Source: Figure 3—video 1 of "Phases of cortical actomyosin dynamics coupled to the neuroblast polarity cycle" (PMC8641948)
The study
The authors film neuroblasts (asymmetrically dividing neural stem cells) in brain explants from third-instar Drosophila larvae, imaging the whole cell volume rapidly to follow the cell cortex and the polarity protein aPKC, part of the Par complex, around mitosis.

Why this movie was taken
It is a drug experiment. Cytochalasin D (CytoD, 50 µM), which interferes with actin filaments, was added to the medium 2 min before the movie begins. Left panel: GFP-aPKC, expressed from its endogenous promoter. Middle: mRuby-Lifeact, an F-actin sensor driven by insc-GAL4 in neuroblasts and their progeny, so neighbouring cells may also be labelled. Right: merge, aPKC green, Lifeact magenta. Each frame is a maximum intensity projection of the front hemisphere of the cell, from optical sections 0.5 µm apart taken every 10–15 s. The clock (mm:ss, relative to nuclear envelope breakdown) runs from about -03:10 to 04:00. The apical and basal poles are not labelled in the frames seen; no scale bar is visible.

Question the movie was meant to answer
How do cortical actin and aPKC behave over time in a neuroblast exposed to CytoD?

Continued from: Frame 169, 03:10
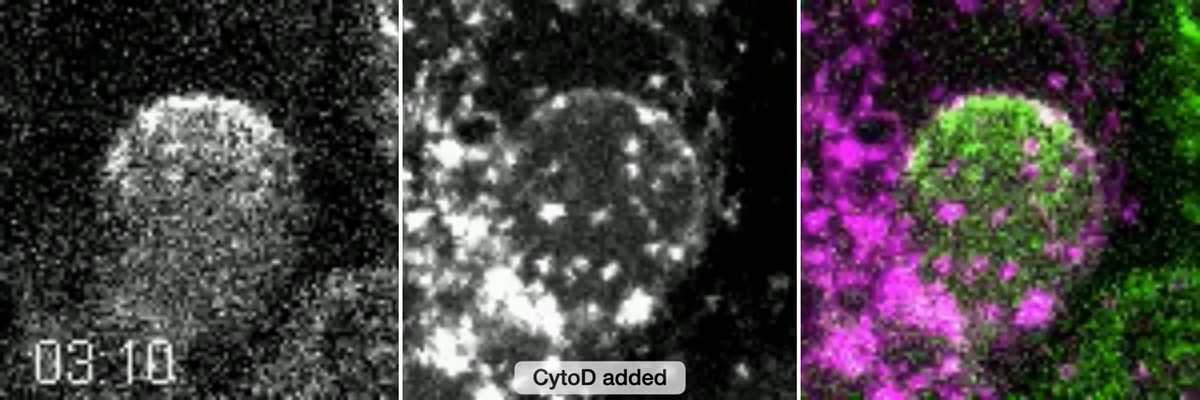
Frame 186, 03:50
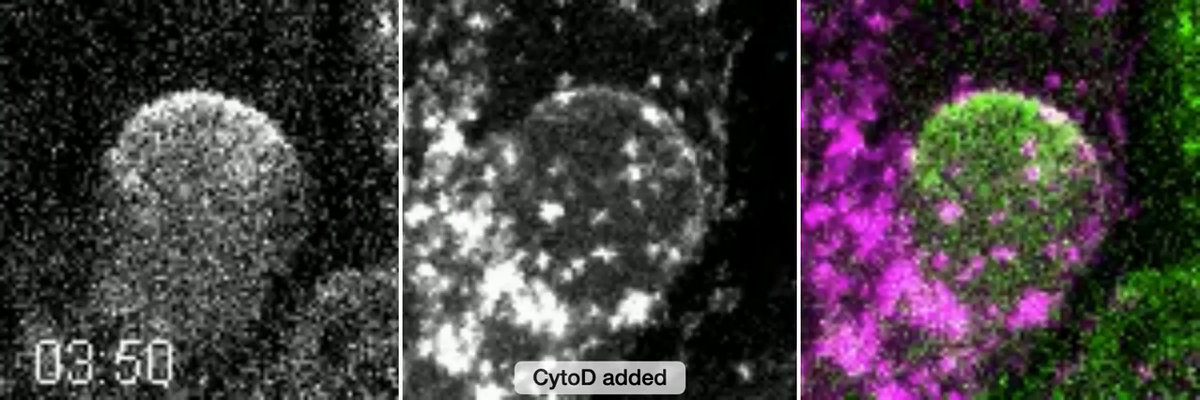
The neuroblast reaches almost four minutes after nuclear envelope breakdown with aPKC still held across its broad apical dome and not gathered. GFP-aPKC runs along the rim from shoulder to shoulder at every time point. The grainy patches seen over the dome at 03:10 look more even from 03:30, but the rim's extent does not shrink toward the apex, as compaction would require. This probably reflects exchange at the membrane or noise. The apical surface has become visibly more domed and edges outward again here, so part of the rim's prominence may come from its geometry.

The thin Lifeact rim along the apical surface and one flank persists, so the residual actin I described at 03:10 is stable but evidently not gathering aPKC. The clump below the domain and the pair within it stay in place, whereas the former apical focus continues down the shoulder. One basal focus flattens at 03:50, and the basal row as a whole still advances toward the cell centre. Actin aggregates in the adjoining cells, probably progeny, shift and change shape more. The neuroblast shows no anaphase elongation or furrow.

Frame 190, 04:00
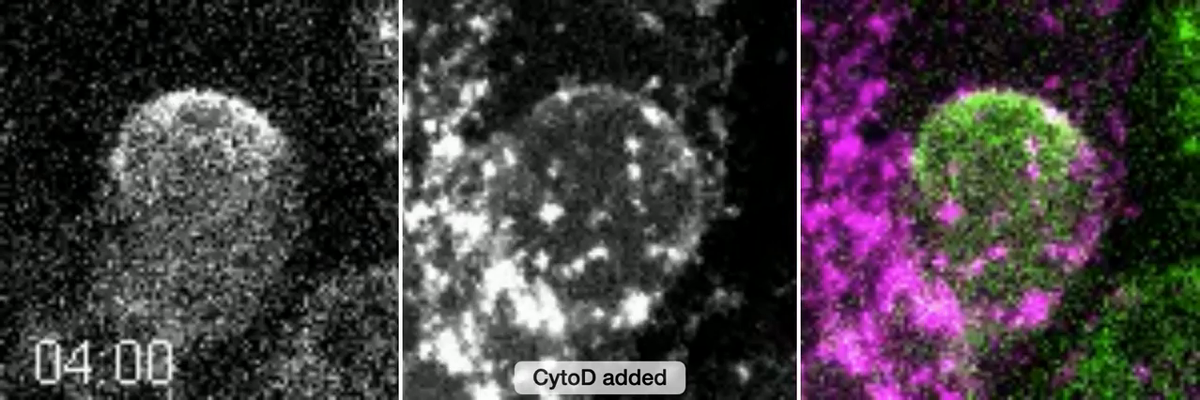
The neuroblast ends the movie as it has spent most of it, with aPKC held on a broad apical dome and never gathered into a tight cap. In this last 10-second step, GFP-aPKC along the rim and both shoulders does not measurably change, and the domain does not narrow. The Lifeact clump below the domain stays put, and the foci within it form a short column without drifting apically. The basal row has travelled toward the cell centre by about a fifth of the cell's width since -01:00. In untreated neuroblasts, progeny contacts near the basal pole are dragged apically by the cortex in prophase (PMC8174105), so a weak remnant of that pull, or progeny moving by themselves, could explain it.

Over seven minutes, apical retention outlasts severe actin fragmentation while no flow crosses the aPKC domain, which supports separate requirements for holding and gathering aPKC. The residual actin rim means that retention may still use some actin. This movie ends before visible anaphase, so by itself it cannot exclude later gathering.

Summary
The neuroblast polarizes by loading aPKC onto its apical cortex. In earlier work on untreated cells, actin-dependent flow then gathers aPKC into a compact cap that keeps fate determinants basal. Here, CytoD was already acting at -03:10: Lifeact lay mostly in scattered clumps, with one thin strand that had largely broken up by -02:40 and reappeared in fragments. GFP-aPKC was broad and apically enriched from the start. Its apical rim rose gradually from about twice to about three times the cytoplasmic level by nuclear envelope breakdown, probably by recruitment, though doming of the surface may exaggerate this. Between 00:20 and 01:00 aPKC filled the dim central zone, showing that the nuclear envelope had opened. Through 04:00 it stayed on the dome, neither compacting nor spreading over the basal half. The clump below the domain stayed fixed and the foci within it did not move toward the apex; one apical focus slid down a shoulder. Basal foci formed an arch around -01:00, broke into a row and crept toward the cell centre. A thin apical Lifeact rim grew clearer. The cell had not visibly entered anaphase by 04:00.

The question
The movie answers the question largely. In this CytoD-treated neuroblast, cortical actin is fragmented and shows no apical flow across the aPKC domain, while aPKC stays apical without gathering. Frames -03:10 and -01:10 show the loss of the strand; -01:10, 00:20, 02:10 and 04:00 show the clump almost fixed while aPKC remains broad, spanning about 130-145° of the outline throughout. In the study's untreated cell, aPKC is a small, sharp cap by about 02:00, so the window covers the time when gathering should occur. A longer recording of apparently the same treated cell still shows broad apical aPKC and no furrow at 08:10. In the study's latrunculin movie, where Lifeact structures in the cell almost vanish, aPKC instead spreads around the outline over about ten minutes. Together these support gathering needing organized actin more than retention does. Limits remain: there is no pre-drug view of this cell, actin loss is incomplete and only one hemisphere is shown.

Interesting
1. The apical surface is flattened at -03:10 and domed by 04:00, advancing outward by about a tenth of the cell's width while a neighbouring cell stays still, so drift does not explain it. Mitotic rounding may proceed on residual cortex or osmotic pressure; relaxed cortical tension could look similar. Three-dimensional membrane imaging with and without CytoD, plus tension measurements, would test this.

2. A thin apical Lifeact rim is faint at -03:10, about twice as bright as the area inside it by -00:10, and clearer still by 04:00. A drug-resistant or newly assembled mitotic cortex may help hold aPKC. I am fairly sure of the rim but unsure of its role, and edge-on viewing exaggerates it. Graded CytoD or latrunculin doses, with a membrane marker for normalization, would show whether aPKC loss tracks rim loss.

3. The basal Lifeact row moves steadily toward the cell centre, by about a fifth of the cell's width in five minutes, while the clump nearer the apex stays fixed. In untreated cells the cortex drags progeny contacts apically (PMC8174105), so this may be a weak remnant of that pull, basal constriction, or progeny spreading over the neuroblast. The movement is clear; its cause and even the cell it belongs to are guesses. Labelling neuroblast and progeny membranes separately, with myosin, would decide.

